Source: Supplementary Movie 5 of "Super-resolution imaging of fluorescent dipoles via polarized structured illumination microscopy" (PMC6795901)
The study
The authors develop polarized structured illumination microscopy (pSIM), which uses the polarized laser light of a SIM microscope to map both the fine structure of a sample and the orientation of its fluorescent molecules (dipoles). They test it on DNA, actin and microtubules.

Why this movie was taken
It is the live-cell test. Human U2OS cells were transfected with α-tubulin-GFP, which labels microtubules; no drug or other treatment is described. Imaging was by 3D-pSIM, 3 ms exposure, 0.67 reconstructed volumes per second (about 1.5 s per frame). The single panel is a small region of a cell; the text does not say whether this file shows one optical section or a projection. Colour is not a second marker: hue encodes the in-plane orientation of the GFP dipoles at each pixel, and brightness encodes fluorescence intensity. No colour wheel is visible in the frames supplied. The printed clock runs from 0 to 30 s. Scale bar 1 µm.

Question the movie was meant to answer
Can microtubules and the orientation of their GFP dipoles be followed over time in a living cell, and how does dipole orientation relate to filament direction?

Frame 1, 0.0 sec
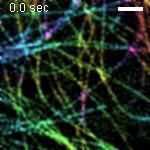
Microtubules are hollow polymers of α/β-tubulin, about 25 nm wide, that serve as tracks for motors and help organise the cell interior. In cultured interphase cells, plus ends typically grow at roughly 0.1–0.3 µm per second and can abruptly switch to faster shrinkage, while motors and actin flow bend and slide the shafts. Thirty seconds is therefore enough to see ends move micrometres across this roughly 6 µm region, if any lie within it.

The α-tubulin-GFP marks the lattice. If its linker lets GFP tumble freely, dipole orientation should average out; if GFP is held at a preferred angle, orientation should follow the filament. This experiment tests that coupling as the filaments move.

At the start the cell holds a dense, crossing network, with no sign of a spindle in this small area. Single or few-filament strands run between brighter tracts, where several microtubules probably lie side by side. GFP already looks ordered: strands with similar headings mostly share a dipole orientation, and the orientation shifts where a strand curves toward a new heading. No key is shown, but the same study's actin movies give a reference. Phalloidin dye dipoles are known to lie along actin (PMC11071302), and a microtubule here carries the orientation code of an actin filament turned by about 90°. If the code is shared, the GFP dipoles lie roughly across the microtubule axis. Crossings are ambiguous because they mix populations. One frame cannot show which ends are growing, and an apparent end may simply leave the focal plane.

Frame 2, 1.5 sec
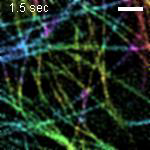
The microtubules are moving mainly sideways, by bending and shifting, while the network's overall layout holds. A kinked shaft right of centre has straightened, and farther along it a bend has moved roughly 0.2–0.3 µm in 1.5 s. Motors pulling on neighbouring filaments, or flow of the surrounding cytoplasm, probably supply the force, and the thick tracts move less, as cross-linked or anchored bundles would.

A strand more than 1 µm long near the upper edge has become much more continuous. Growth at typical plus-end speeds would add less than 0.5 µm, so it more likely shifted sideways or into focus. No end can yet be called growing or shrinking.

As the kinked shaft straightens, its dipole orientation turns slightly, consistent with GFP following the lattice. The central cross-running tract is less tidy: part of it now reads like the steeper strands crossing it, probably because their signals mix, so it is weak evidence either way.

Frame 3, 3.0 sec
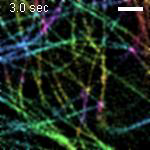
The network is still remodelling by bending, and the largest movement is in the steep shaft right of centre. Its lower part swings about 0.7 µm sideways in 1.5 s, while the curved strand beside it becomes visible over a similar extra length. They may be one hooked microtubule whose bend has shifted, or two neighbours moving together. At roughly 0.5 µm per second, this outpaces typical plus-end growth and fits motor-driven pulling or release of a strained filament, though the force source is unseen.

The central tract also tilts: its inner part rises about 0.25 µm and straightens, while the stretch beyond the crossing breaks up. Its dipole orientation becomes more uniform, and the swinging shaft's orientation rotates where its heading changes, strengthening the case that GFP is held at a fixed angle to the lattice. The thick lower bundle barely moves. The upper-edge strand has faded again, supporting a shift in position or focus over growth.

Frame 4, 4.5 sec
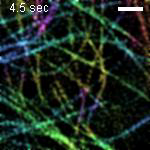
The microtubule right of centre continues its swing and is being drawn into a deeper hook. Its upper part hardly moves, while its lower stretch shifts another 0.35 µm toward the cell's central filaments. The curved strand beyond straightens, and the bend joining the two drops about 0.5 µm to reach the thick lower bundle. The signal can be followed around the bend apart from a dim stretch of about 0.2 µm, so a single hooked microtubule is now likelier than two neighbours, although crossings leave some doubt.

The traced contour gains over 1 µm in 1.5 s, far more than growth could add, so the filament probably slides lengthwise into the bend. In LLC-PK1 epithelial cells, dynein bends microtubules this way against temporary pinning points (PMC4790857); no motor is labelled here.

GFP orientation rotates where the lower stretch leans, but abruptly, and on the hook's steep inner side it does not match the heading, perhaps because neighbouring signals mix. The kinked strand near the upper right smooths into an arc and its odd local orientation vanishes, perhaps because a crossing filament had contributed there.

A slanting strand across the centre becomes continuous over about 1.7 µm, so an existing microtubule probably shifted into focus. The thick lower bundle stays put.

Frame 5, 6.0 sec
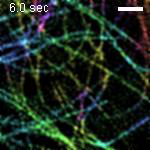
The hook right of centre keeps deepening, but more slowly: its inner side moves about 0.15 µm farther inward, while the bend lies against the thick lower bundle and drops less than 0.1 µm. Motor pulling may be weakening, or the bundle may resist; neither force is visible.

Higher up, the shaft no longer reads as continuous. A gap of roughly 0.5 µm separates its upper and lower parts, while the slanting central strand bridges about 0.7 µm to meet the lower part at a bend. Overlapping microtubules may have slid apart, or a linking segment may have bowed out of focus. Severing or shrinkage of the upper part is possible, but its apparent end must persist to count.

The lower part now forms a smooth arc toward the cell's centre. Its GFP orientation changes along the arc, but much more sharply than the heading does, and the hook's steep inner side still does not match. Mixed signals at the crossings or motion between raw exposures could do this, so the arc is weak evidence for dipoles held at a fixed angle.

Farther out, the strand toward the upper right swings about 0.25 µm inward and straightens. A faint arc over 1 µm long appears at lower right, more likely entering focus than growing.

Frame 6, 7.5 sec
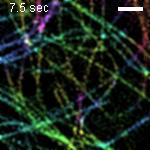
The bright strand on the right loosens into two roughly parallel microtubules, up to about 0.3 µm apart, that still converge at a bright point farther along. Both are dimmer than the earlier strand, as expected if it was a pair lying too close to resolve. They were probably pushed or pulled apart between shared contact points, though refocusing of a neighbour is possible.

The upper part's apparent end on the steep shaft has not persisted. A faint arc now runs from the upper region to the lower part, whose top has moved outward about 0.3 µm. This weakens my severing and shrinkage options and suggests the hooked microtubule is bowing, although a different filament could supply the link. The hook itself hardly deepens further. Its traced contour is now about 3 µm longer than at the start, so filament length has probably been fed in from outside this region or another depth.

Dipole orientation is less tidy here: the separating pair shows local orientation shifts without matching bends, and the hook's inner side also departs from its heading. Overlap, or motion between the raw exposures, could distort the readout, so these patches do not argue strongly against GFP being held relative to the lattice.

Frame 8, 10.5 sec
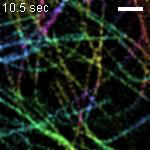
The bowed microtubule right of centre is relaxing inward, as an elastic rod would when its load eases. Its middle moves about 0.6 µm toward the network's centre, mostly in the first 1.5 s, leaving a steep, nearly continuous shaft. The hook below is also starting to shrink: its bend lifts about 0.15 µm off the lower bundle and its traced contour shortens by roughly 0.7 µm, probably as filament slides back out. This further weakens severing, although the upper part may belong to a neighbouring filament now aligned with it. GFP orientation changes as the shaft steepens, but not cleanly on the hook's inner side, so it adds little.

Above it, two cross-running strands that were up to about 0.3 µm apart draw together into one band. Motors or crosslinkers could be zippering them, but straightening alone would also do it. In the separated pair farther right, the inner member sags into a curve and its bright contact with the outer one is lost, so that contact was probably transient.

The long slanting strand across the centre now looks interrupted beside the shaft, while its outer stretch holds position. Breakage is possible, but dimming or a shift in focus is likelier.

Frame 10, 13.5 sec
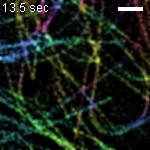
The hooked microtubule is relaxing: its bend rises about 0.3 µm off the lower bundle and its sharp corner opens into a rounded one, while the strand it had lain against dims. With its outer part, it now traces a smooth U about 2 µm across. This is how a stiff filament straightens when load or contact is released, and its traced contour shortens by about 0.8 µm, consistent with sliding back out. The outer arm of the U is probably a second microtubule, since a faint strand already curved down there earlier and now overlies the hook.

GFP orientation turns smoothly around the floor of the U, as expected if each dipole keeps a preferred angle to the local lattice. It departs from the heading along the steep inner side, where another strand crosses, so the agreement holds for only part of the bend.

The steep shaft above straightens further, with little of its earlier bowing left. The short slanting strand crossing its lower part becomes more continuous, yet its outer tip holds to within about 0.1 µm. If that is a true end, it is neither growing nor shrinking measurably; it may instead leave focus there.

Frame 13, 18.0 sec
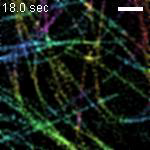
The hooked microtubule has recoiled almost to its course at the start. Over 4.5 s the floor of the U rises roughly 0.5 µm, mostly in the first 1.5 s, and flattens. The outer arm shifts to the edge of the region and is lost from view without the floor breaking, which supports its being a separate microtubule. The inner side first tightens into one bright strand, then resolves into two thin ones, so a neighbour, perhaps the straight strand that crosses there, lay too close to separate. Fast recoil followed by slow settling fits elastic relaxation after a pinned or pulled filament is released; similar bends in LLC-PK1 cells form, relax and restore their shape in about 25 s (PMC4790857).

As the outer segment levels, its GFP orientation rotates with it, and orientation now follows the filament closely around the bend, the clearest support here for a preferred angle to the lattice.

The short slanting strand's tip now advances about 0.3 µm over the last 3 s. That 0.1 µm per second fits slow plus-end growth, but its crossing with the shaft shifts outward too, so sliding remains possible.

Nearer the thick lower bundle, a short stub becomes a curved strand over 1.5 µm longer within 1.5 s, and it persists. An existing microtubule probably moved into focus, so the stub's end was not a true tip.

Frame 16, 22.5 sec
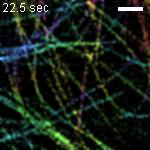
The steep shaft right of centre is leaning outward into the floor of the old U, replacing a corner with a shallow bend, as a filament losing strain would. Its lower stretch moves about 0.3 µm outward over 4.5 s, while the floor's inner end rises about 0.2 µm. GFP orientation rotates along the leaning stretch. It also turns in the branching strand above the central tract as that strand becomes less steep, so two separate sites support dipoles held relative to the lattice.

The short slanting strand's tip gains only about 0.2 µm, mostly in the first 3 s. Slow growth followed by a pause fits, but so does a focus change. The shaft's lean alone can move their crossing outward, so that shift was weak evidence for sliding.

A short spur farther out becomes a faint strand about 2 µm long, appearing mainly on both sides of its original position. An existing microtubule probably entered focus. The thick lower bundle still holds its course.

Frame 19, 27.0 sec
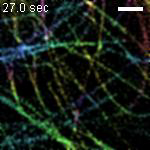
The thick lower bundle keeps its course but loosens, so it is not as rigid a unit as I implied. Its swollen middle narrows, and a patchy side strand becomes distinct up to about 0.3 µm away. Neighbouring microtubules are probably separating as cross-links or crowding ease, though refocusing could also reveal them. Where a blurred, forked strand joins the bundle, one smooth arc emerges and its lower part shifts about 0.2 µm. GFP orientation turns progressively along this arc.

The old U's lower corner relaxes into a shallow curve, again with orientation tracking slope. The short slanting strand's tip holds nearly still for 3 s, then appears almost 0.3 µm farther back within 1.5 s, erasing its latest gain. That would be slow for a shrinking end, and the last stretch disappears in one step, so loss of focus or brightness is at least as likely and my slow-growth reading weakens.

A strand below the central tract now runs continuously outward for over 3 µm, probably because an existing microtubule came into focus or alignment.

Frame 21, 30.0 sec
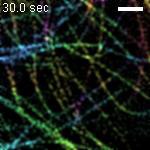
The slanting microtubule across the old shaft's lower stretch now reads as part of a filament about 3 µm long, reaching inward to the thick lower bundle. Its outer tip hardly moves at first, then reappears 0.3–0.4 µm farther out in 1.5 s, back about where it stood before its retreat, while the inner side also fills in. A return to the same place and extension both ways favour an existing filament shifting into focus or alignment, so the tip I tracked was probably not a true end. Two strands fanning out beyond the bundle also sharpen, probably for the same reason.

Bending continues, but gently: the innermost steep strand below the central tract leans over near its top, and its GFP orientation rotates with it. A kinked diagonal in the upper right straightens into a longer line, with neighbouring segments dimming.

Over 30 s the network bent, separated and realigned around persistent tracts, without a convincing growing or shrinking end; the hooked microtubule formed a deep bend and recoiled, and the second half was calmer than the first. Dipole orientation mostly followed local filament direction, supporting GFP held at a preferred angle to the lattice. Judged against the same study's actin movies, and assuming a shared orientation code, that angle is roughly perpendicular to the axis.

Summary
Microtubules are stiff tubulin polymers that carry motor traffic and are bent by forces from motors, crosslinkers and surrounding cytoplasm. Over 30 s this patch of cytoskeleton changed mainly by bending and sideways shifts around two persistent thick tracts. The largest event was one bending cycle. A thin microtubule beside the network's open area, hooked from the start, was drawn inward at up to about 0.5 µm per second. Its bend dropped about 1.1 µm to the thick lower bundle by 7.5 s, rose again fastest around 15 s, and was near its starting course by 18 s. Its traced contour gained and then lost about 3 µm, so it probably slid lengthwise, as motor-pulled microtubules do in other epithelial cells (PMC4790857); no motor is labelled here. Elsewhere, neighbouring strands separated (7.5 s), drew together (10.5 s) and loosened from the thick bundle (27 s). The network was calmer in the second half. Strands often appeared over micrometres in 1.5 s, too fast for typical growth, so most probably entered focus. Overall signal fell by about a third, mostly in the first 15 s, so dimming alone does not show loss. No end could be called growing or shrinking: the slanting strand's tip crept outward, stepped back, then reappeared in place by 30 s.

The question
Largely yes. Microtubules and their GFP dipoles can be followed in the living cell at 1.5 s intervals, although crossings and focus changes often break filament identity. Across all frames dipole orientation depends on filament direction, and it turns with the filament as segments tilt at 18 and 22.5 s. This supports GFP held, on average, at a preferred angle to the lattice. That angle is roughly perpendicular to the axis. No key is shown, but the orientation code is shifted by about 90° from that of actin in the same study's movies, where phalloidin dye dipoles lie along the filament (PMC11071302). This assumes both movies share one code. Because the two filaments differ, the coupling is unlikely to be a mere reconstruction artefact of line-shaped objects. Agreement is poorest for steep strands, crossings and the hook's inner side from 4.5 to 13.5 s, probably from mixed signals or motion between exposures.

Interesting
First, the hooked microtubule returned to nearly its starting course after a detour of about 1 µm. A pinned filament may have been pulled into a bend and released, as dynein does in LLC-PK1 cells (PMC4790857). Confidence is moderate, because crossings could hide a swap of filaments and no marks on the lattice show sliding. Faster volumetric imaging with sparse or bleach-marked labelling, with and without dynein or kinesin inhibition, would test this.

Second, the thick bundle holds its course while thin neighbours bend. Crosslinking proteins or anchorage could stiffen it. The difference is clear, the cause unknown. Co-imaging candidate crosslinkers and depleting them, or cutting the bundle with a laser, would help.

Third, on the hook's steep inner side GFP orientation departs strongly from the filament's heading while the bend is tight, then agrees again once it relaxes. Mixed signals from crossing strands or motion during acquisition are likeliest; altered GFP packing on a sharply bent lattice is a weaker guess. By contrast, the odd-looking steep patch near the centre is broadly what its own heading predicts. Finer axial sectioning of sparsely labelled cells, with a flexible-linker GFP as control, would separate these.

